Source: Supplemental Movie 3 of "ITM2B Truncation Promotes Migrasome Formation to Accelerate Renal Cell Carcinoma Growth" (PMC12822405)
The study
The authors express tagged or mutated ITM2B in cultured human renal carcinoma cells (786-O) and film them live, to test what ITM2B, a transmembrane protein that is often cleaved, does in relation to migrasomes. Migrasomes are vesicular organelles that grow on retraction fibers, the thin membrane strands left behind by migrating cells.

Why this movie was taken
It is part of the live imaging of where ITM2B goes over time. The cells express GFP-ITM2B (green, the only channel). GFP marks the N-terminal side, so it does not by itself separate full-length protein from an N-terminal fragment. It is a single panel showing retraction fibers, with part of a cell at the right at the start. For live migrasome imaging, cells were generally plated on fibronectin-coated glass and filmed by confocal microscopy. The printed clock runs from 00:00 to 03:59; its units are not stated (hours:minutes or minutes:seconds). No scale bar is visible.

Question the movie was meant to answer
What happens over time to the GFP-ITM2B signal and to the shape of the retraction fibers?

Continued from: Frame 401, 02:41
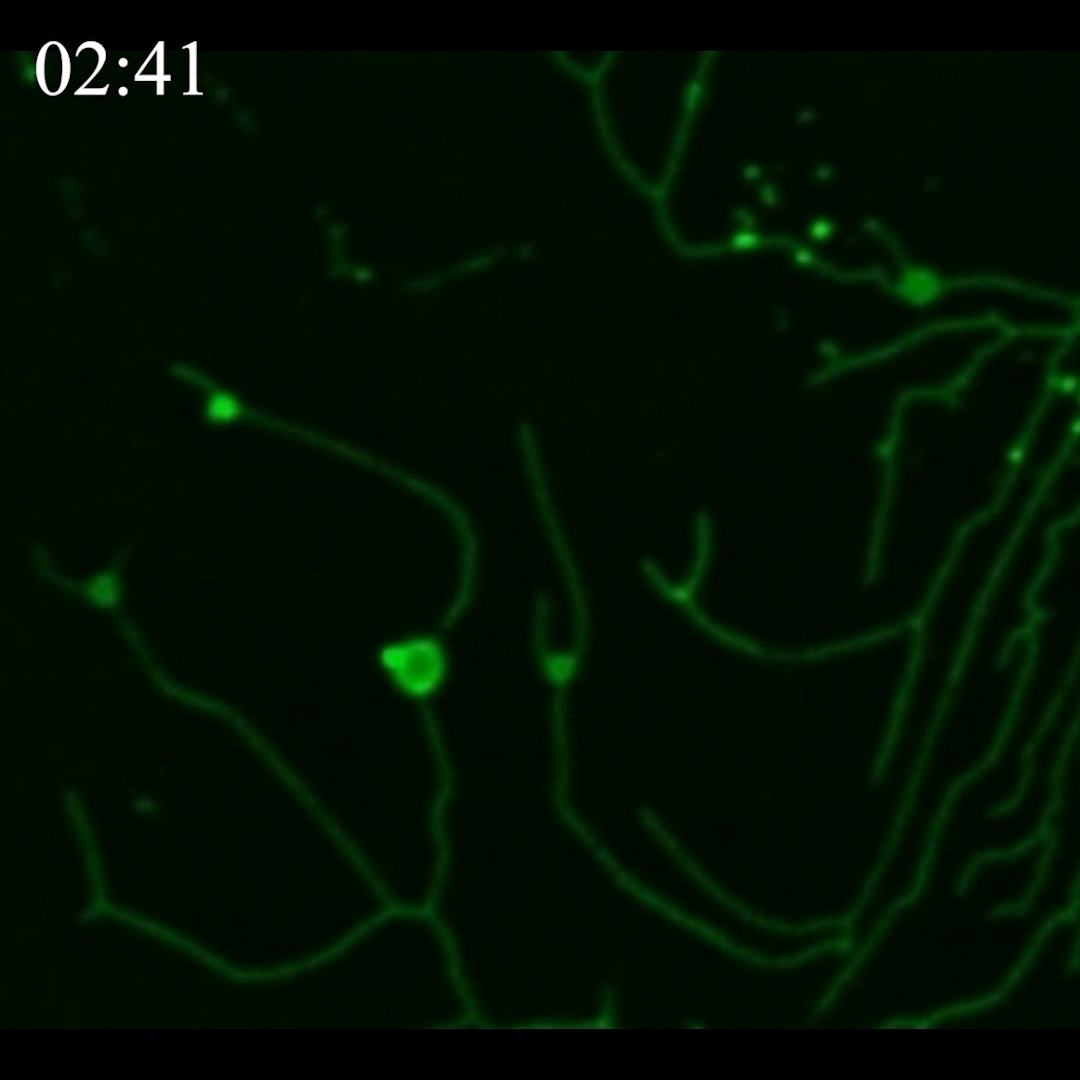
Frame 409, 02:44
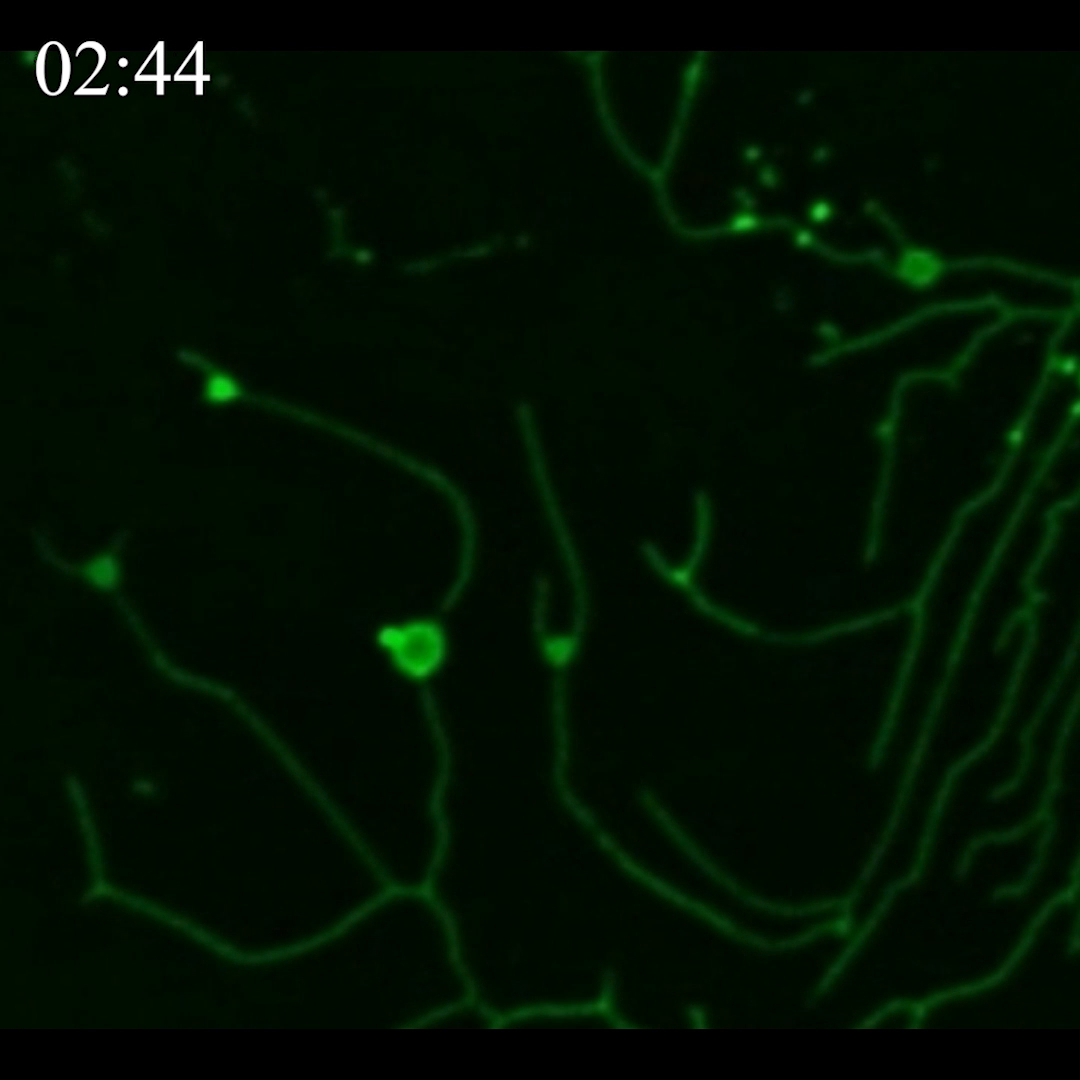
The network is close to steady over this short interval, apart from one arm and the shape of the original body. The last long arm of the upstream body keeps drawing in, losing about a sixth of its exposed length, while the body gains at most a little signal. A weakly held end yielding to membrane tension would do this.

The original migrasome-like body's main part rounds up while the side bulge stands out as a smaller knob, separated by a sharper notch; this develops gradually and persists to the end. I had read the bulge as relaxing into the body, but it now looks like a distinct lobe. It may be branch membrane still held by a narrow neck, or a second small swelling beside the first. A tilt or small rotation of the body could also expose it more clearly, and no pinching off is visible.

GFP-ITM2B still marks a bright rim around a dimmer center in the main part, with no clear widening, consistent with a lumen and a growth plateau. The main fan body shows a faint rim again, but its comings and goings leave a lumen there unproven. The fibers otherwise keep their form and fairly even label, so tension and anchorage are probably near balance.

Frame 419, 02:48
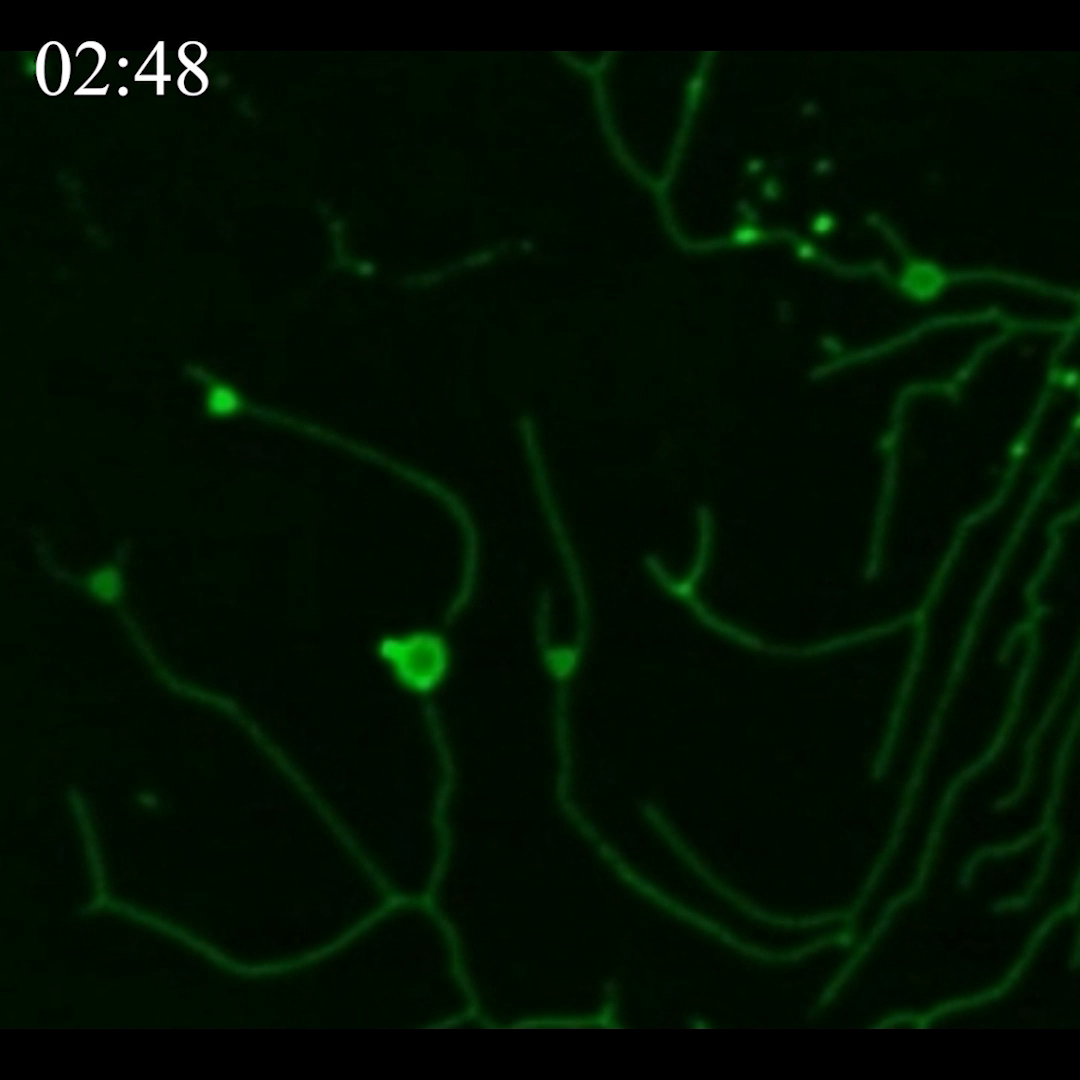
The network stays near mechanical balance, so the new information here is mostly about persistence. The original migrasome-like body keeps its bright GFP-ITM2B rim, dimmer center and distinct side lobe throughout, with no widening. Because the lobe holds its shape and its place against the main part while the whole field drifts, a passing tilt is less likely. Branch membrane kept apart by a narrow neck, or a second small swelling, fits better.

The one remaining arm of the upstream body shortens slightly early on and then holds, while the body becomes a little more compact. This is probably residual membrane tension drawing the arm in against a weak attachment, but the change is too small to show that it feeds growth.

The main fan body also stays round and shows its rim more consistently, which makes a lumen there somewhat likelier, though it is small enough for compression to mimic one. Other junctions and long fibers keep their form and fairly even label.

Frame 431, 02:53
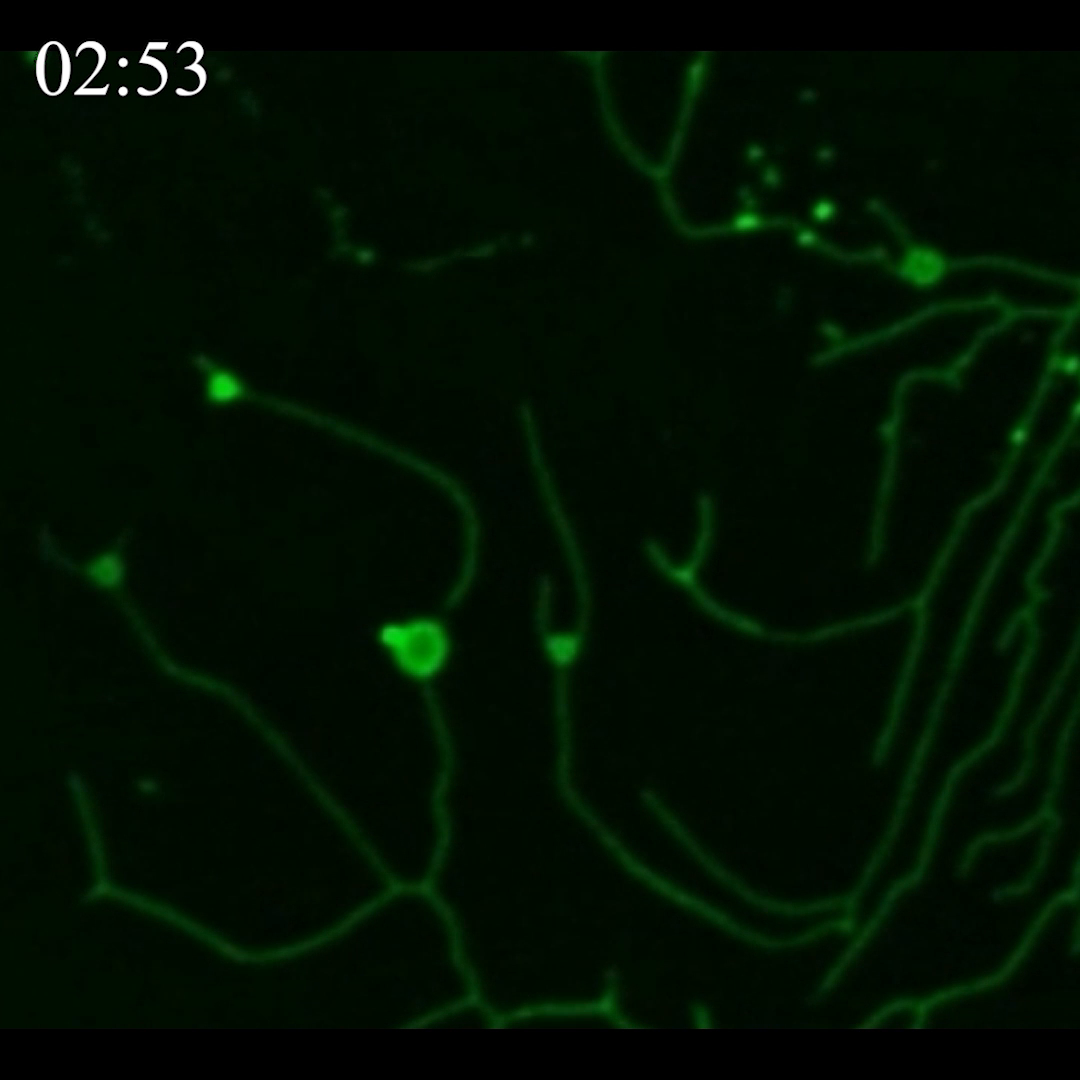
Most of the network stays near mechanical balance: fibers and bodies shift together with the drifting field, and no junction visibly swells or gains much GFP-ITM2B. The exception is the last arm of the upstream body, which loses about a quarter of its exposed length by roughly 02:50 and then nearly holds. Its end is probably slipping from a weak attachment under membrane tension. The body does not measurably widen with it, but the arm is so thin that its membrane would add little, so this neither shows nor excludes transfer.

The original migrasome-like body keeps its width, bright rim, dimmer center and side lobe, so its growth plateau holds and the lobe neither merges nor pinches off.

The upper fiber still fades to almost nothing just before this body, yet the gap keeps its length and the fiber's curve does not recoil. A very thin tether under tension, too faint to resolve, would look like this. So would a break, with both sides held by the substrate, so I can no longer assume that this fiber still feeds the body.

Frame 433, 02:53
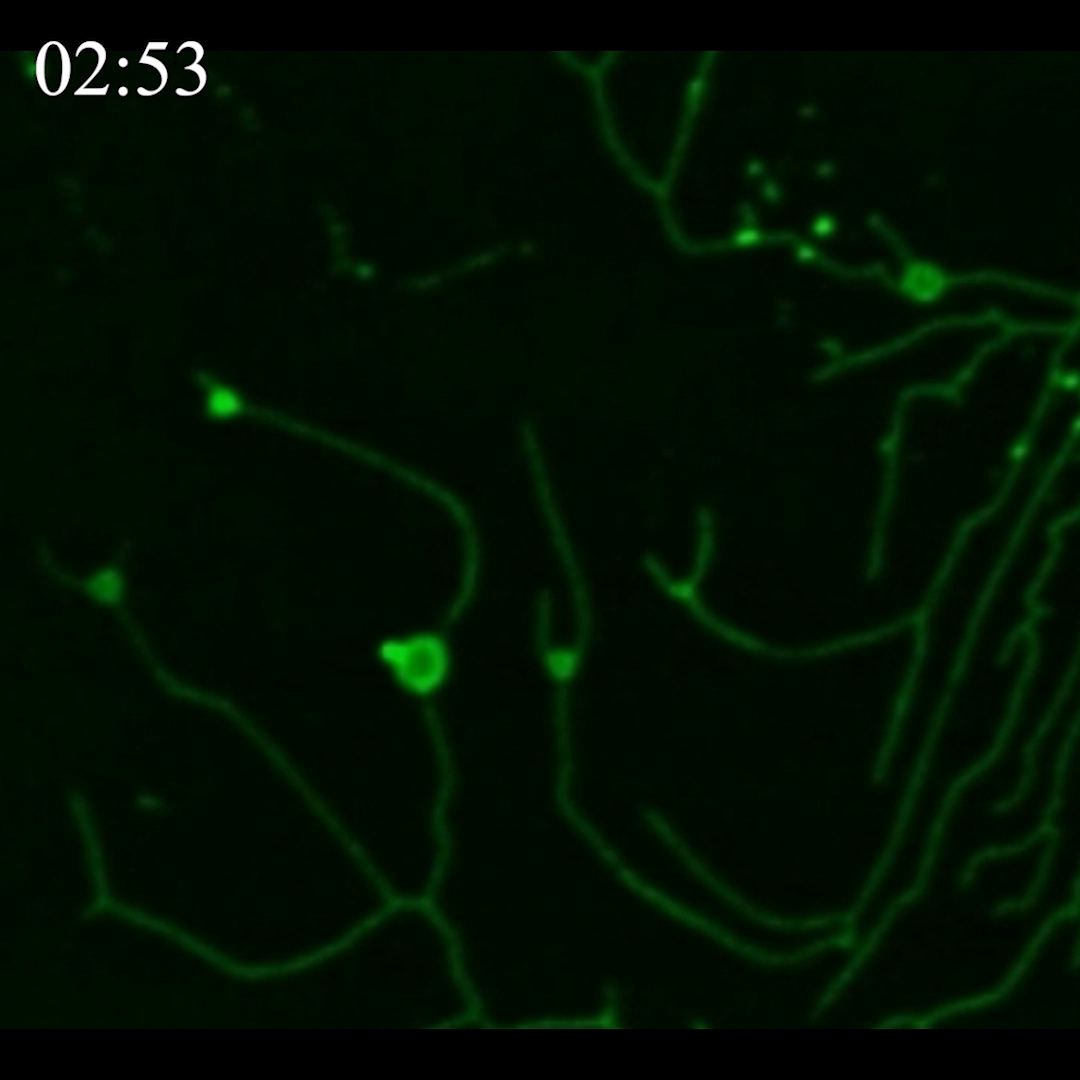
The network stays near mechanical balance over this very brief interval: the fibers, free ends and migrasome-like bodies all shift together, which is drift of the field and not migration or contraction. No junction visibly swells or gains GFP-ITM2B, and the original body keeps its width, bright rim, dimmer center and side lobe.

The useful detail is the upper fiber, which can now be followed faintly almost to the shoulder of that body, where the body's outline rises slightly toward it. This makes a thin, dim tether likelier than the break I raised earlier, although the image refreshes at the same moment, so the fiber may only have become easier to see. It does not show that membrane is flowing through it. The main fan body's rim is also clearer, with the same caution, so a lumen there remains plausible but unproven.

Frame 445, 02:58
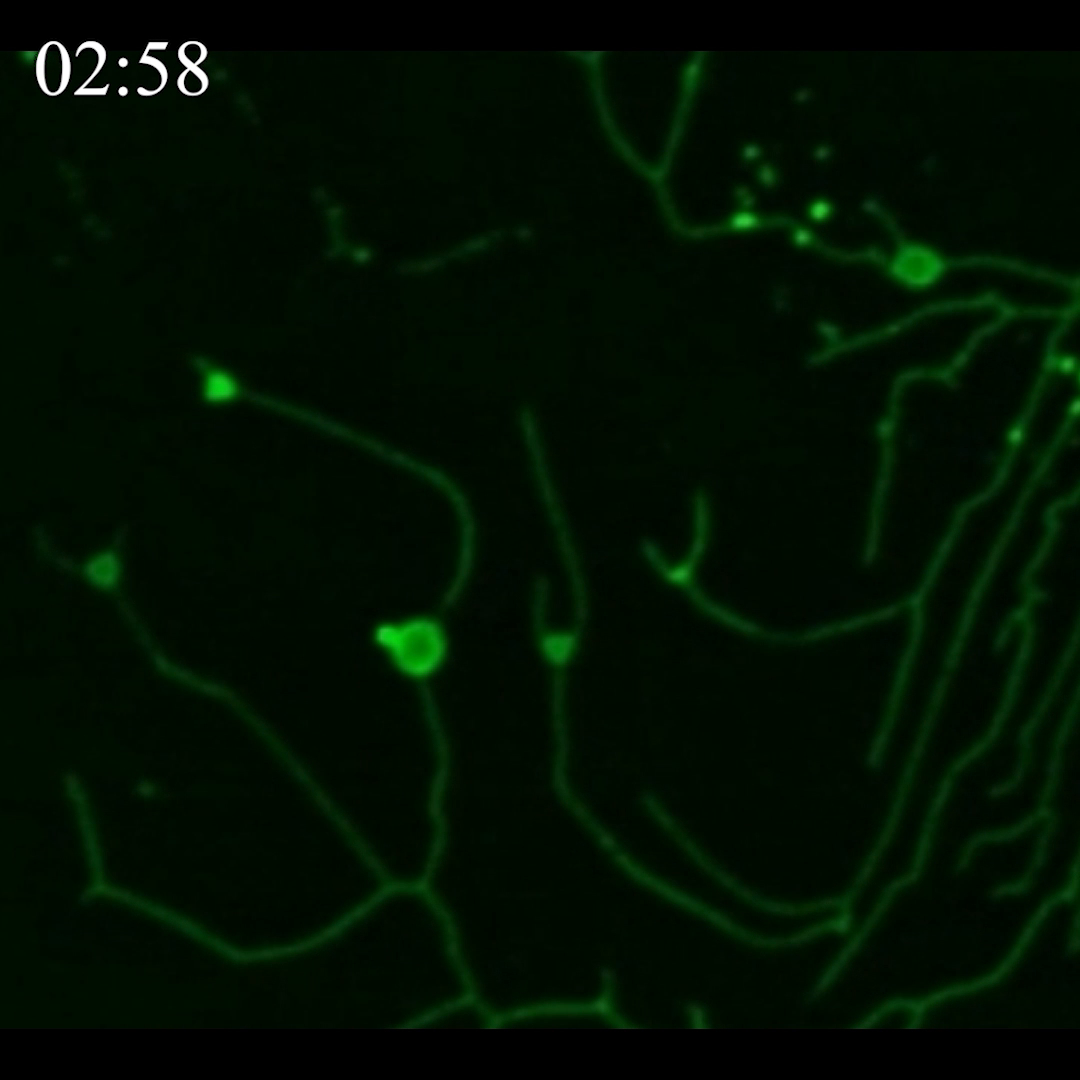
The main fan body starts to grow again. It widens gradually through the interval, adding about a quarter to its area, becomes slightly oval and gains GFP-ITM2B, while its rim stays brighter than its center. Because the change builds up over successive images rather than at one refresh, it is probably real swelling, with membrane and fluid entering through the joined fibers, though no flow is visible. No branch visibly retracts into it at this moment, so the supply is probably spread along the longer fibers.

The rest of the network is close to mechanical balance: its fibers, free ends and other bodies move together with the drifting field, and no junction gives way. The original body keeps its width, its bright GFP-ITM2B rim and dimmer center, and its side lobe behind the same notch. A lobe that neither relaxes into the body nor pinches off is probably separated by a stable narrow neck, or is a small second swelling.

The upper fiber again fades just short of this body, but its curve does not recoil. A thin tether remains plausible, yet its visibility varies too much to establish continuity or membrane flow. GFP-ITM2B remains in both the bodies and the fibers, with no sign that the fibers are being emptied into them.

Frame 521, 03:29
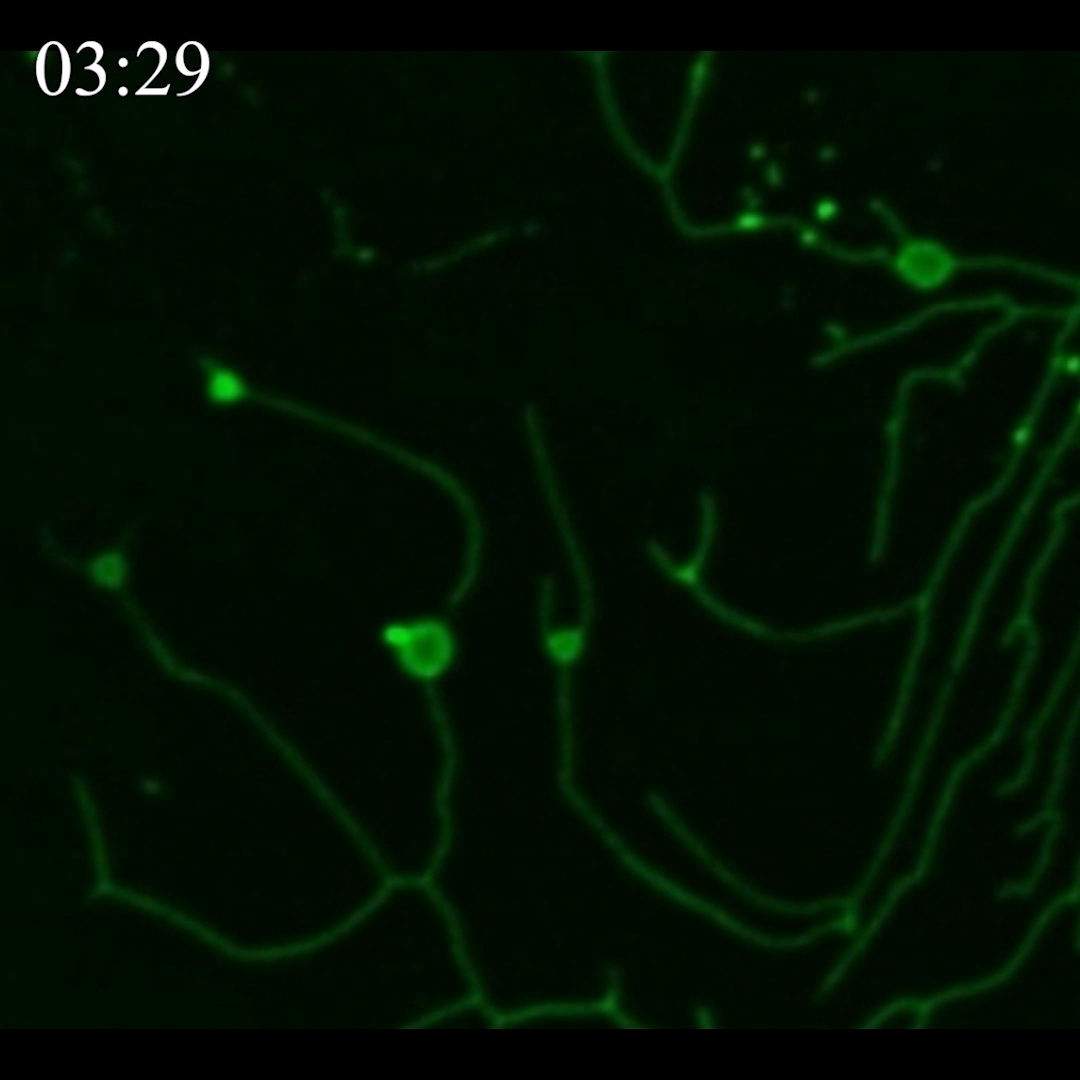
The main fan body completes a growth spurt early in this interval and then nearly holds. It widens by roughly a tenth until about 03:05, and its GFP-ITM2B rim and dimmer center now persist, so a lumen is the best reading. Membrane and fluid entering through the joined fibers could produce this, though no flow is visible. Growth that comes in a burst and then pauses suggests a supply or tension that changes with time, rather than a steady inflow.

The original body keeps about the same width while its center looks more clearly dimmer than its rim. Its side lobe stays narrow, bright and distinct, and may hold tightly packed or folded membrane. Some bleaching could sharpen the rim by reducing saturation, so I do not read this as ITM2B leaving the center.

Among the crowded lower fibers, one free branch shortens markedly toward its junction and a kink above it relaxes, so weak anchors are still failing. No comparable body forms there, so a retracting branch alone does not promptly produce one. The long fibers remain labelled and largely intact.

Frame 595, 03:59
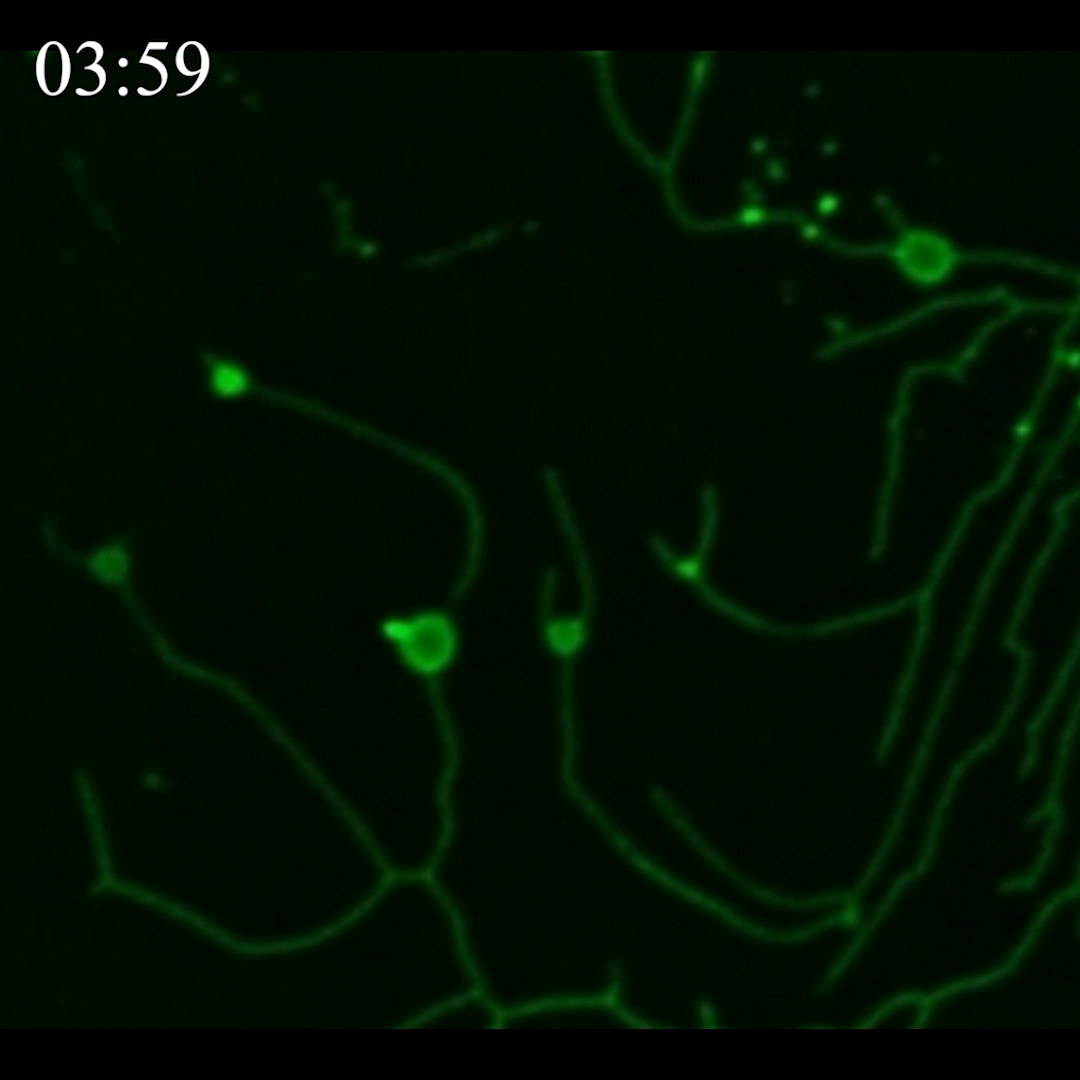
The fibers are still remodelling slowly, most clearly at the middle fork, where the longer arm keeps its base but loses about a quarter of its length from the free end. It draws in mainly after 03:34, with no recoil, which fits a weakly held end yielding to membrane tension. The junction below becomes rounder and less triangular, with a hint of a dimmer center. Arm membrane may be feeding it, though it barely widens and no flow is visible.

The main fan body is still growing, about a tenth wider by the end, and its GFP-ITM2B center becomes clearly dimmer than its rim, strengthening the case for a lumen. The original body's side lobe narrows to a tapered point while its main part keeps its rim and perhaps widens slightly. Lobe membrane is probably being absorbed, which weakens my idea of a stable neck or second swelling.

Among the lower fibers, a side twig is absorbed and a free end shortens. By the end, ITM2B marks migrasome-like bodies mostly at junctions, yet still labels the long fibers, which have neither emptied nor broken up.

